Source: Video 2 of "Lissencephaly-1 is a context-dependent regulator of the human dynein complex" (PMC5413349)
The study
The authors use purified proteins and TIRF microscopy, with no cells, to test how LIS1 and other regulators affect the interaction of the human motor dynein with microtubules. One assay is microtubule gliding, in which dynein is adsorbed on glass and fluorescent microtubules are added with ATP.

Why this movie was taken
It is a control for the gliding assays, without dynein. The glass was incubated with dynein storage buffer in place of dynein, blocked with casein, then incubated with 30 µM recombinant human LIS1 dimers. The LIS1 solution was then replaced with a mix containing taxol-stabilised porcine microtubules and 2.5 mM ATP. Only microtubules are fluorescent (HiLyte488-tubulin, shown white on black); LIS1 is not visible. TIRF shows mainly what is close to the glass. Single panel, one frame per second, 120 frames, 2 min of real time. Frame width 80 µm (about 0.16 µm per pixel); no scale bar or clock is visible in the two frames seen.

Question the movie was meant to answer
How do microtubules behave near a glass surface incubated with LIS1 but no dynein?

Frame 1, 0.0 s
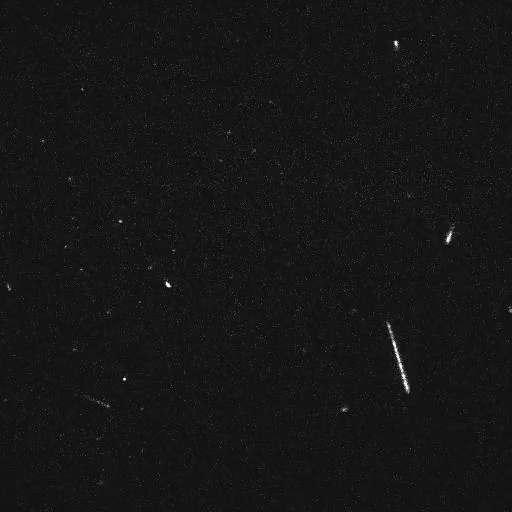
This is a gliding assay with its motor removed. Normally dynein, fixed to the glass, hydrolyses ATP in its AAA+ ring while its stalk tips cyclically bind and release the microtubule, so the anchored motors hold filaments at the surface and push them along. LIS1, a dimeric regulator, is known from other work to bind dynein's motor domain and modify its grip and stepping. Here only LIS1 that stuck to the casein-blocked glass should remain, so the test is whether it, or the glass itself, can capture or move microtubules. Taxol suppresses growth and shrinkage, so filament length should stay nearly constant, and with no motor the ATP should drive no directed sliding.

At the start, few microtubules are near the surface. One, about 11 µm long and straight, is bright along its whole length, so it lies almost flat within the TIRF field. A short filament fades toward one end and another is faint throughout, probably because they are tilted or lifted into solution, though uneven labelling could contribute. The compact spots may be short fragments, end-on filaments or tubulin aggregates. One frame cannot separate binding from a filament drifting past; that depends on whether these filaments stay, pivot or leave.

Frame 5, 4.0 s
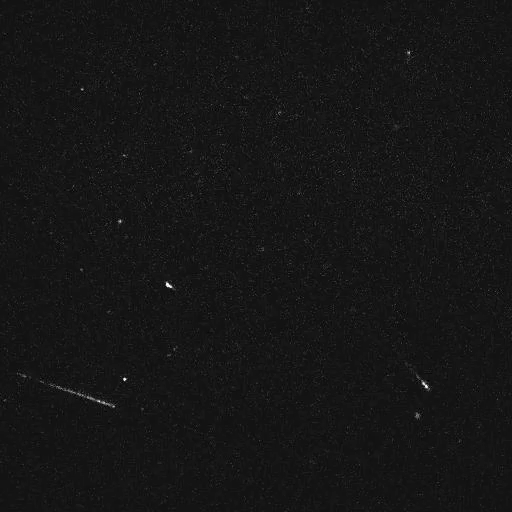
The microtubules are behaving like free rods jostled by solvent molecules. The long one swings by roughly 30° within the first second and shifts sideways, then changes little in heading while rocking vertically. Its far end fades first, the whole length returns to the surface, then the opposite end and middle fade, leaving one tip bright. With taxol present, fading over a second means lifting out of the TIRF field, not depolymerisation. Because neither end stays down, no fixed tether is apparent, though brief weak contacts remain possible. It also never slides steadily along its axis, as gliding would require.

The short filament has left the surface. Beside the leftmost of the fixed spots, a filament about 16 µm long now lies near the glass; it is probably the faint one noted earlier, of which only part was visible. A few compact spots stay put, so some material does stick, probably nonspecifically, but any surface-bound LIS1 is not holding these long filaments.

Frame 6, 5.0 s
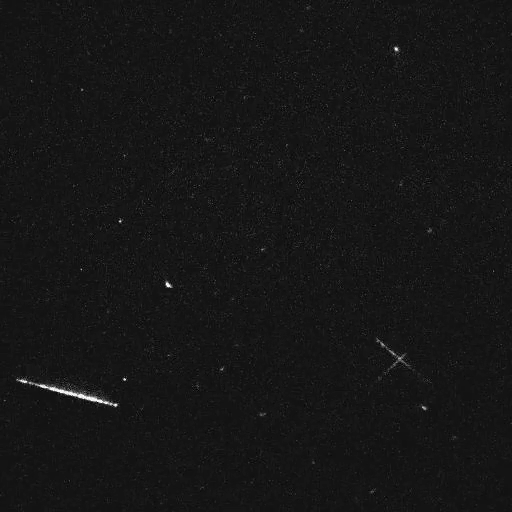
The microtubules keep making loose, short-lived approaches to the glass. The roughly 16 µm filament has settled closer, brightening along its whole length within a second while its length stays the same, so more of it now sits within the TIRF field. It also turns by about 5°, with one end shifting sideways by about 1 µm and the other by about half that. That is a swing rather than sliding along its axis. The smaller movement at one end could hint at a weak contact, but one interval cannot show a pivot.

The 11 µm filament see-saws: its previously bright tip dims as the rest of its length drops back into view. A fainter line now crosses it, most likely a second microtubule arriving from solution.

Two compact spots are probably diffusing, having apparently shifted by about 2 µm in different directions, while others have not moved. So stuck and free material coexist, and there is still no directed transport despite the ATP.

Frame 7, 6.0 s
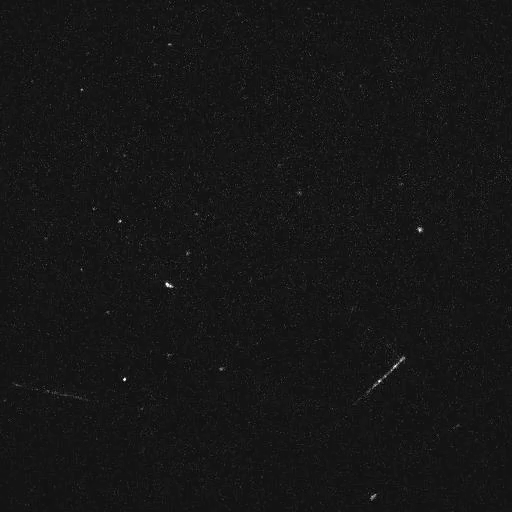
The microtubules still come and go from the glass within a second, so neither the casein coat nor any adsorbed LIS1 is holding them. The 16 µm filament that had just settled dims along its whole length and disappears towards the end nearest the fixed spot, while its heading changes by only a few degrees. It has most likely lifted and tilted out of the TIRF field. Since neither end stays bright, the possible weak contact I raised has not held it down.

In the crossed pair, the brighter microtubule has vanished and the fainter one now shows about 11 µm, on the same line as before. This fits a second filament descending as the first diffuses away, though their similar lengths leave a fast swing of one filament possible.

Several compact spots stay fixed while others vanish or appear. The bright elongated one stays in place but seems to turn slightly, perhaps a short fragment stuck at one point. No filament shows directed gliding.

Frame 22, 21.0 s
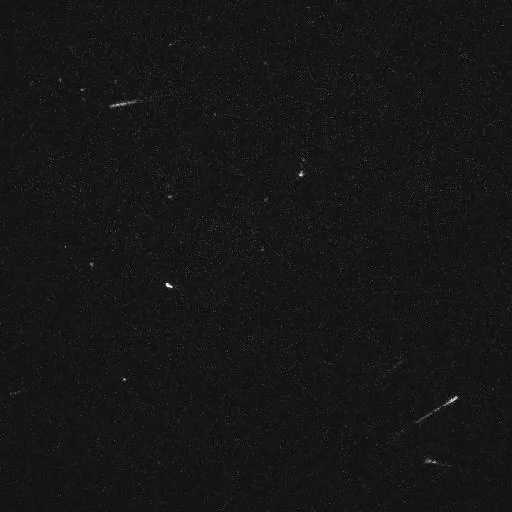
The surface still fails to capture long microtubules firmly, although one keeps coming back to the same place. The fainter filament of the crossed pair shows about 16 µm at 8 s. The 11 µm I gave it was therefore only the visible part, which favours a separate, longer microtubule. It is gone at 11 s and again at 17–18 s. Whenever part of it returns, at 12–16 and faintly at 21 s, that part includes the same upper end, which stays within about 1 µm of one place. A loose tether at that end is possible, but long rods diffuse slowly enough to return without one. An 11 µm filament, probably the one seen at the start, crosses it again at 8–10 s while turning about 15°.

Near the left fixed spot, probably the same long filament swings roughly 35–40° between 6 and 16 s, and both its ends move by several micrometres. By 21 s other filaments have arrived, each brighter at one end, probably tilted.

The elongated fragment stays put while a faint tail flickers at one end, suggesting a short microtubule stuck at one end. One new spot lands by 14 s and stays. Small material can thus stick, but no filament shows sustained gliding.

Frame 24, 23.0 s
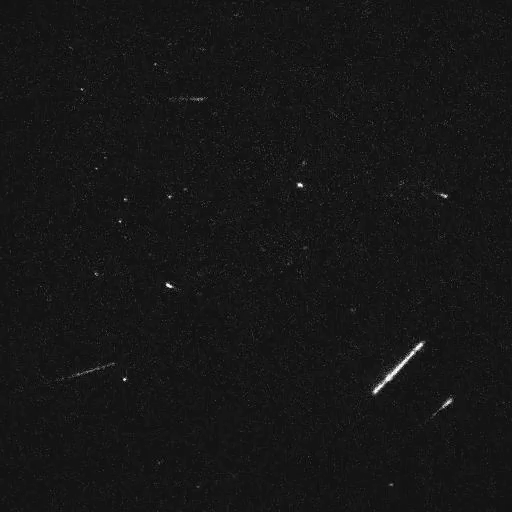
The microtubules keep exchanging between solution and the surface within a second. An 11–12 µm filament is bright and sharply bounded at both ends by 23 s, so it probably lies flat, deep in the TIRF field. One second earlier only a faint filament about 16 µm long, probably the one that crossed here before, lay in that area at a slightly different angle. The bright one is therefore more likely a separate microtubule arriving, possibly the 11 µm one seen at the start, than the long one settling. Lying close to the glass is not yet binding; that requires it to stay.

Its neighbour keeps one tip within about 1 µm for 2 s while turning roughly 10°, and the rest fades by 23 s. A transient contact at that tip is possible, but so is slow diffusion with tilting. The other partly visible filaments from 21 s vanish within a second.

The elongated fragment remains anchored, whereas a bright upper spot shifts by nearly 2 µm, so it is probably free. There is still no consistent gliding.

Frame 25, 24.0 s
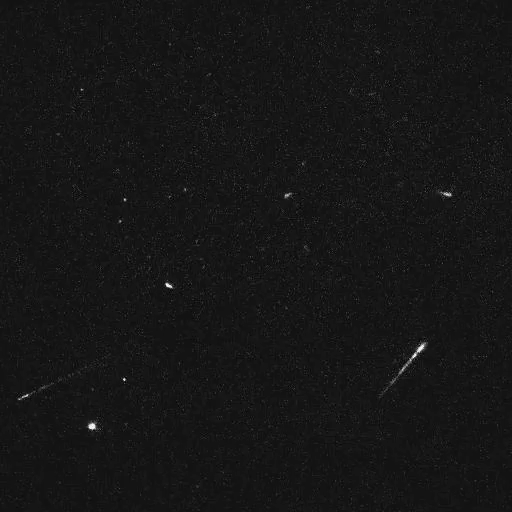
The bright microtubule was close to the glass but not firmly bound. Within a second the 11 µm filament turns by about 5° and fades progressively from one end, while its visible length stays about 11 µm. It has most likely tilted, one end lifting out of the TIRF field. The bright end moves only about 0.4 µm and the lifting end over 1 µm, so a brief contact at the bright tip is possible, though ordinary tumbling would look the same. Its neighbour, whose nearly steady tip hinted at contact, has gone, so any such contact was short-lived.

Near the left fixed spot, a filament see-saws: its near end dims while its far tip brightens, and it turns by about 7°. Its visible length of about 16 µm suggests it is the earlier long filament.

The elongated fragment remains anchored, while the mobile upper spot shifts another 2.5 µm and now looks elongated, probably a short microtubule tumbling freely. A bright compact spot has newly arrived; whether it sticks is unknown.

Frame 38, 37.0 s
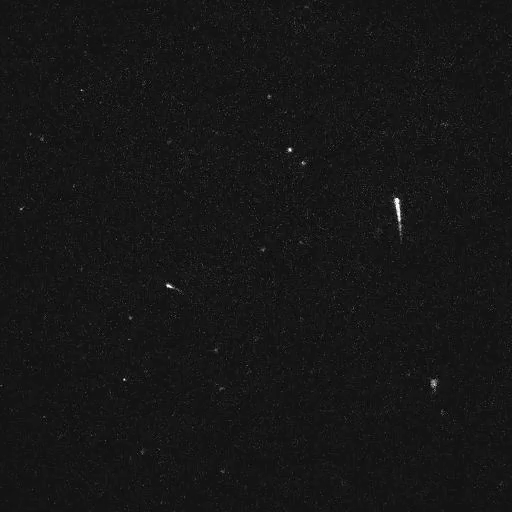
The surface still does not retain long microtubules. Both long filaments seen at 24 s have essentially left the TIRF field by 26 s, apart from a faint trace of the 11 µm one. By 28 s no long filament is visible, so the nearly steady bright tip I considered a possible contact did not hold. The newly arrived bright spot has also gone by 26 s.

Shorter or partly visible filaments then appear at scattered places and vanish between sampled times. At 37 s another shows about 7 µm, bright at one end and fading toward the other, so it is probably tilted and longer than it looks.

The elongated fragment gives the clearest contrast. Its bright end stays put while its tail reaches 4–5 µm at 30 s, then shortens again. It is thus probably a microtubule several micrometres long, stuck at one end with the rest swinging in and out of the TIRF field. Its anchor could be nonspecific adsorption or LIS1, but this is a rare attachment, and its fixed end shows that it does not glide.

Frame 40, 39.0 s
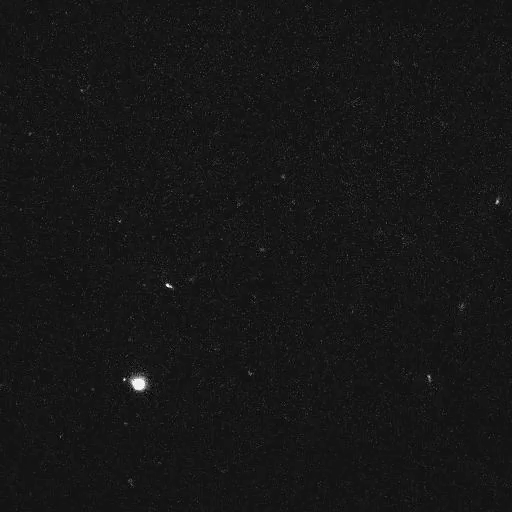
The long microtubule has left the surface again, so what looked like a close approach at 37 s was another brief visit. After one second a faint streak about 5 µm long lies in its place at a heading about 25° different, and by 39 s it is gone. If this is the same filament, it swung and lifted out of the TIRF field; a second filament passing is also possible.

A very bright, compact object arrives by 38 s beside the left fixed spot. It is probably a clump of tubulin or microtubules, since no filament extends from it. It shifts about 3 µm by 39 s while the fixed spot stays put, so it is not held by the surface. That is fast for an object as wide as it looks, so saturation or blur probably exaggerates its size, unless local flow helped carry it.

The elongated fragment keeps its bright end anchored while its tail leaves the field, consistent with attachment at one end. Nothing glides.

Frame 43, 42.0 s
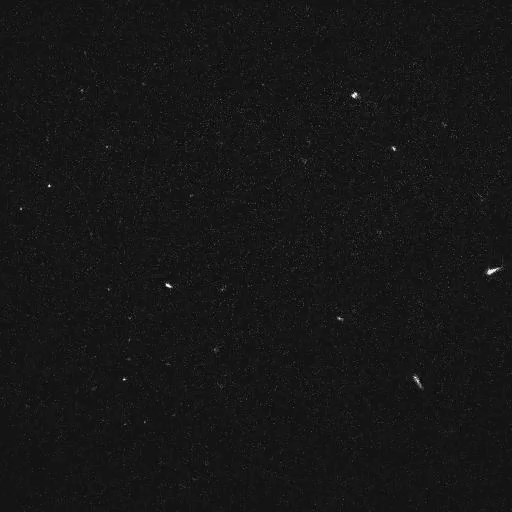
The surface continues to hold a little small material while failing to capture long microtubules; none is recognisable near the glass in this interval. The very bright clump is gone by 40 s, whereas the fixed spot beside it has not moved. The clump therefore either diffused or was carried out of the TIRF field, and it was not stuck.

Two short filaments, each showing about 3 µm, have come near the glass by 42 s. One probably develops from a dim spot that wandered about 2 µm over 3 s while more of its length came into view, as expected for a tilted microtubule settling flatter. The other appears only at 42 s. Both are brighter at one end, so their true lengths may be greater.

A small spot lands on the left by 40 s and keeps its position to 42 s, which is too short to call it stuck. The elongated fragment remains anchored. Other spots shift by 1–2 µm or vanish, and nothing glides despite the ATP.

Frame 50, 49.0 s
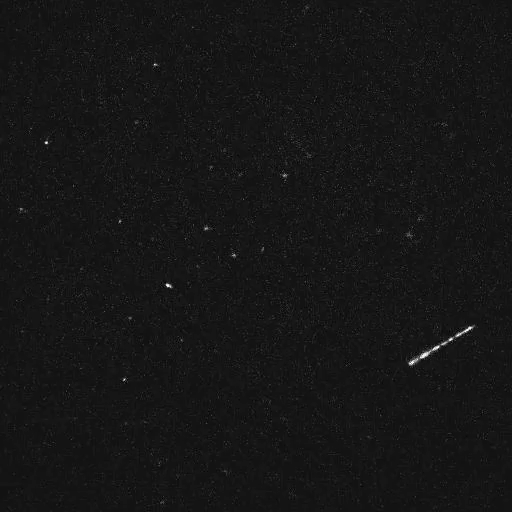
A long microtubule is probing the glass without being captured. It see-saws: its upper end is bright at 46 s, the opposite end at 47 s, the upper again at 48 s, and by 49 s nearly its whole length, about 12 µm, lies within the TIRF field. Meanwhile it turns roughly 40° in 3 s, slowing at the last step. One end shifts almost 3 µm and the other further, so neither is firmly anchored, although a weak, slipping contact near the less mobile end is possible. That is a large turn for diffusion alone, so tilting or slight flow may contribute. It is not gliding, because the movement is mainly rotation.

Another faint long filament visits at 43–44 s and has gone by 46 s. A short one appears at 44 s, is missing at 46 s, returns almost exactly there at 47–48 s, then leaves, hinting at a transient contact.

The elongated fragment remains anchored. At the upper left a spot appears by 45 s, brightens by 47 s and stays at the same point to 49 s.

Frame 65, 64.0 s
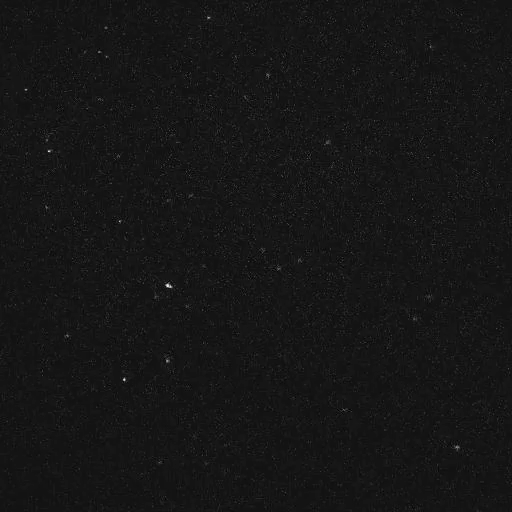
The glass still lets long microtubules go while small particles both land and leave. The 12 µm filament that had lain nearly flat did not bind: by 52 s it is only a faint line of similar length turned about 20° further, most likely lifting away from the surface.

At 54 s probably the same filament dips one end back into the TIRF field. A partly visible one at 56 s lies about 12 µm away, too far for a rod this long to diffuse in 2 s, so it is probably a separate microtubule unless flow carried it. Only short or partial pieces show at 59 s, and no long filament is recognisable at 62 or 64 s.

In contrast, a spot below the anchored fragment holds from 52 to 64 s, and a dimmer one near the centre holds from 56 s. The upper-left spot that appeared by 45 s dims strongly by 52 s but remains faintly at the same point, so whatever landed there probably still hangs on with less of it in the TIRF field. At least one older spot on the left has gone. The anchored fragment has not moved, and nothing glides.

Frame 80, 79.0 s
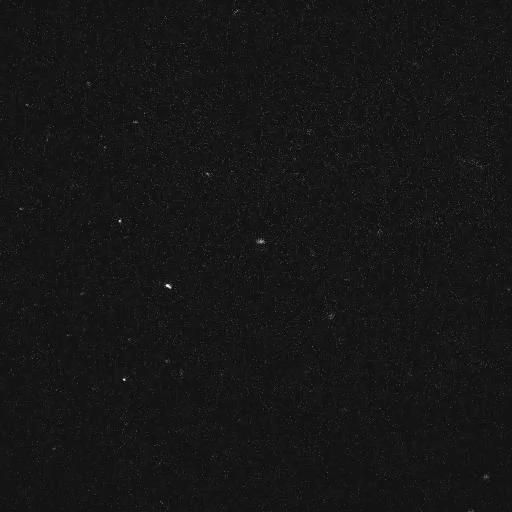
Long microtubules are scarce near the glass: from 64 to 79 s only parts of any come into view, such as a tilted one showing several micrometres at 73 s. Chance is the simplest explanation, though filaments may also have diffused, settled or drifted elsewhere. Taxol makes disassembly unlikely, and surface bleaching should not remove filaments arriving fresh from solution.

One may nevertheless be held. The upper-left spot first seen at 45 s is still at the same point within about 0.5 µm, and from about 70 s a faint tail of roughly 4 µm points away from it in one direction. It is therefore probably the lowered end of a microtubule whose length mostly stands out of the TIRF field.

Small material still comes and goes. Bright compact objects, probably tubulin clumps or short fragments, appear at 66 s, are missing at 69 s, and another very bright one visits at 72 s and leaves by 74 s. A rod showing 3–4 µm lies at nearly the same heading at 66 and 71–72 s. It may be one microtubule revisiting, without needing a tether.

The fragment stays anchored, and the spot below it holds but flickers. Nothing visible glides.

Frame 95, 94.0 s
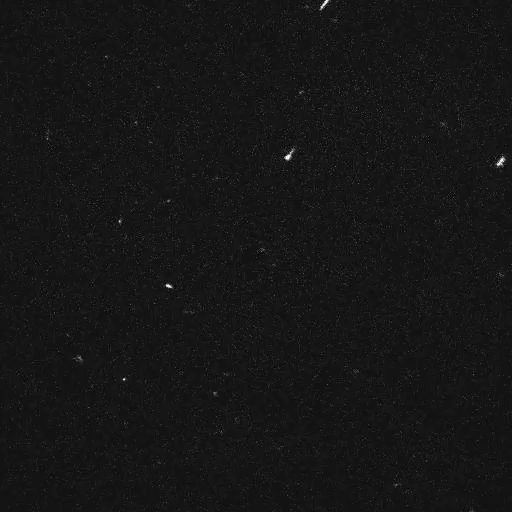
A long microtubule is now clearly held at one end, so the surface does retain one of them. At the upper left, from the point occupied since 45 s, it shows only 1–2 µm in most frames, several micrometres at 86–87 s, and almost 16 µm at 91 s before most of it lifts away within a second. Its heading changes by only about 5° and its lower end stays within about 1 µm. This fits a rod held at one point and rocking in height through the TIRF field; whether LIS1 or bare glass holds it is not shown.

Other long microtubules are still in solution, which supports chance as the reason for their recent scarcity. On the right, a filament bright at its near end at 81 s shows about 15 µm at 82 s and has left by 84 s. Shorter lengths return at 86–88 s with the near end within about 3 µm of its old place, then go by 89 s. It may be the same rod tilting and returning; a brief contact is possible but not required.

The bright anchored fragment also extends its tail at 92 s and loses it by 94 s. Three short, bright pieces have reached the surface by 94 s; whether they stick is unknown. Neither held microtubule glides.

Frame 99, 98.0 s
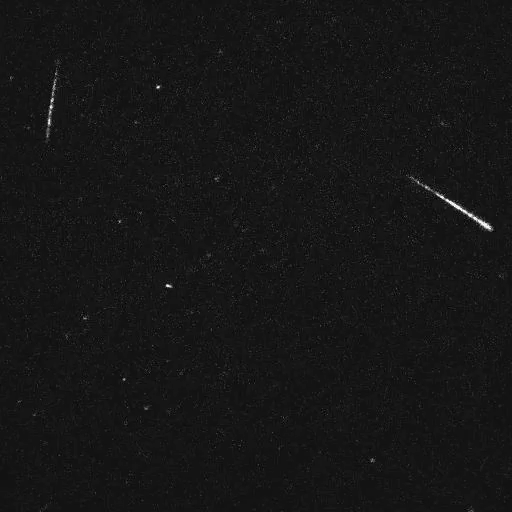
The microtubule held at the upper left swings down towards the glass again. It shows only 1–2 µm at first, more at 97 s, and about 12 µm by 98 s, while its lower end stays within about 1 µm and its heading differs by roughly 8° from that at 91 s. Its lower tip is not its brightest part, so the contact is probably loose or flexible rather than tight, though uneven labelling may contribute.

A second microtubule, about 15–16 µm long, behaves more freely. It may be the right-hand one that has been returning since 81 s, since its length and near end match and its heading has turned gradually. One end is bright at 95–96 s, its whole length is faint at 97 s, and the opposite end is bright at 98 s after it turns about 12°. Both ends move nearly 2 µm in that last second while its middle shifts less, which suits see-sawing without an end tether.

The three short pieces left by 95 s, so they did not stick. The anchored fragment briefly extends its tail at 97 s. Nothing glides.

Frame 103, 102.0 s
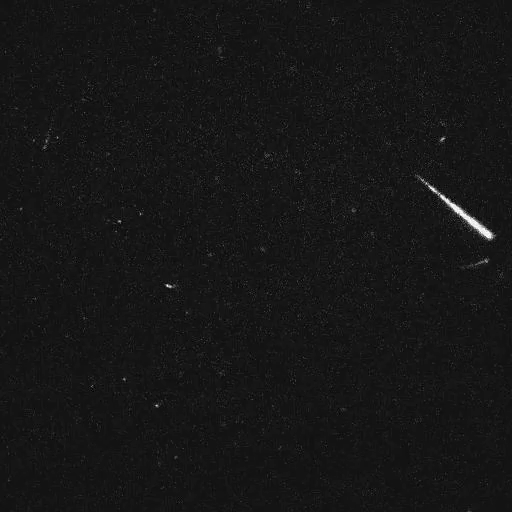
The roughly 15 µm microtubule is lingering at the glass, but not firmly bound. It see-saws once more at 99 s, when its right end fades, so that end was not held throughout. From 100 s the same end is bright again and stays within about 0.7 µm, while the filament swings a few degrees each way and brightens strongly by 102 s. Much of it has probably dropped deep into the TIRF field. A contact beginning near that end is possible, but slow diffusion of a long rod would also suffice.

The held left microtubule fades from about 12 µm visible to 3 µm as most of it lifts away. Its lower tip creeps about 1.5 µm roughly along its axis in 4 s. Since that tip had kept near one point for over 50 s, the contact probably has slack or lets the rod diffuse a little along it. A single small shift is not evidence of gliding.

The anchored fragment stays fixed and extends a short tail by 102 s. A partly visible filament, about 4 µm, has newly arrived on the right.

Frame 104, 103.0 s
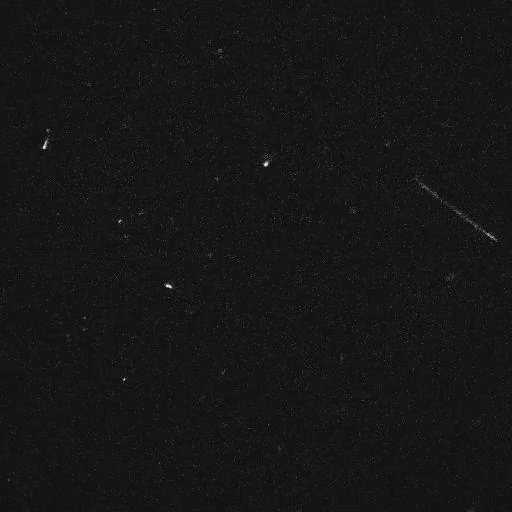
The long microtubule had come close to the glass without binding firmly. Within a second the roughly 15 µm filament dims sharply along its whole length while its length and heading stay nearly the same, within about 2°. The whole rod has therefore most likely risen away from the surface rather than tilted about one end. The right end, where I suspected a contact, loses the most brightness and shifts by nearly 1 µm, so nothing holds it tightly there. The small shift along the axis is within what diffusion allows and is not gliding.

The held left microtubule does the reverse at its lower tip, which brightens while staying within about 0.3 µm; about 3 µm is visible. The held end has probably dipped deeper into the TIRF field without leaving its contact.

The partly visible filament that arrived on the right has gone. A compact object near the centre brightens, probably a fragment approaching the glass, while the anchored fragment stays fixed.

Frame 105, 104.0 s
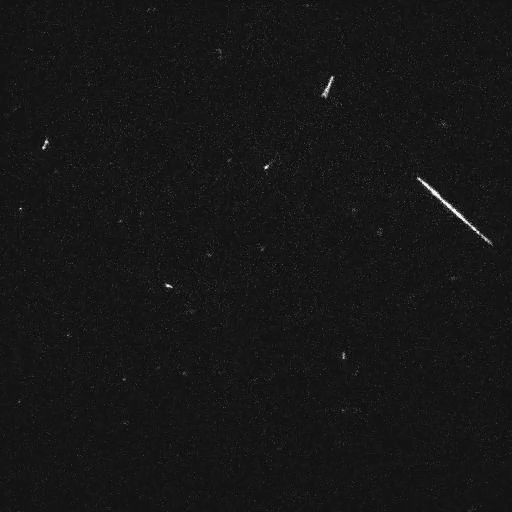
The long microtubule returns close to the glass as quickly as it left, still moving like a free rod. Within a second it brightens strongly along most of its length, while that length stays near 15–16 µm, so it has most likely sunk deep into the TIRF field. It also turns about 5°. The right end, where I earlier suspected a contact, now moves the most, about 1 µm, and is among its dimmest parts, which argues against a tether there. The opposite end shifts only about 0.5 µm, too little to tell pivoting from diffusion.

A filament showing about 3.5 µm has newly arrived higher up. Its upper end is sharp and its lower end splayed, probably because that end swung during the exposure. The compact object near the centre now shows a faint tail about 2 µm long, so it is probably a tilted microtubule.

The left microtubule shortens to under 2 µm visible as it stands up out of the TIRF field, and its lower tip stays put, as its loose hold predicts. The anchored fragment is fixed, and nothing glides.

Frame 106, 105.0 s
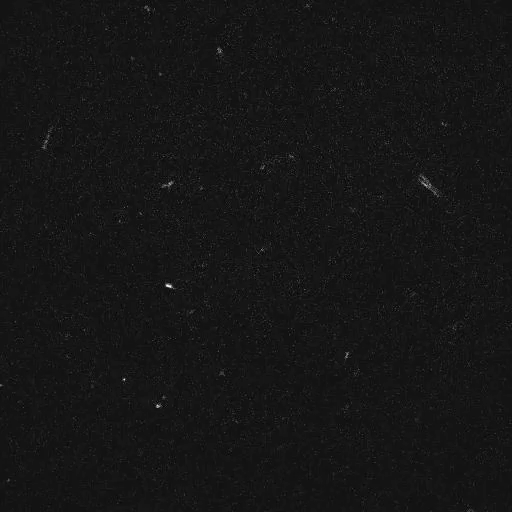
The long microtubule lifts off again, so its deep approach a second ago did not become binding. Of its roughly 15–16 µm, only about 4–5 µm at the upper-left end is still visible, and dimly, while its heading changes by less than about 5°. The rest has most likely tilted up out of the TIRF field. The remaining end stays within about 0.5 µm for a second interval, so a weak contact there is possible. However, it looks broadened and doubled, probably because it moved during the exposure or sits higher, which argues against a tight hold.

The short filament that arrived at 104 s has gone, and the tilted one near the centre has faded. A small object newly appears above the anchored fragment. Another returns below the fragment, where a spot was also present at 100–102 s; whether they stick is unknown.

The left microtubule again shows about 3 µm, dimmer, with its lower tip within about 0.3 µm of its earlier place, so it remains loosely held. The anchored fragment is fixed, and nothing glides.

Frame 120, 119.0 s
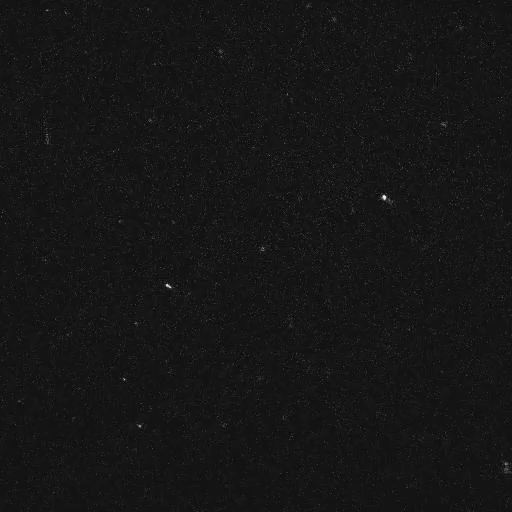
The left-hand microtubule remains tethered at one end to the last frame, the clearest case here of a long filament being retained. Its lower end stays within about 1 µm for 14 s while the filament swings roughly 25° about it. Almost all of its 16 µm comes into view at 106 s and again at 115–117 s, and most lifts away by 118 s. The lower tip also drifts back along the axis by about 1 µm, reversing its earlier creep, so there is no net transport. This fits one loose or flexible contact that allows a little sliding back and forth; a freely diffusing rod would have wandered further. The lower end is dim at 117 s, so a tight hold is unlikely. LIS1 or bare glass could be the anchor.

Other microtubules remain free. The long right-hand one leaves by 107 s, apart from a possible faint trace at 110 s, and a bright 3–4 µm rod seen at 106–108 s is gone by 109 s. A spot below the anchored fragment holds until about 111 s, then apparently shifts and probably detaches, whereas the fragment stays fixed.

Through the last frame, attachments remain rare and no filament glides: LIS1-treated glass without dynein shows no directed transport here.

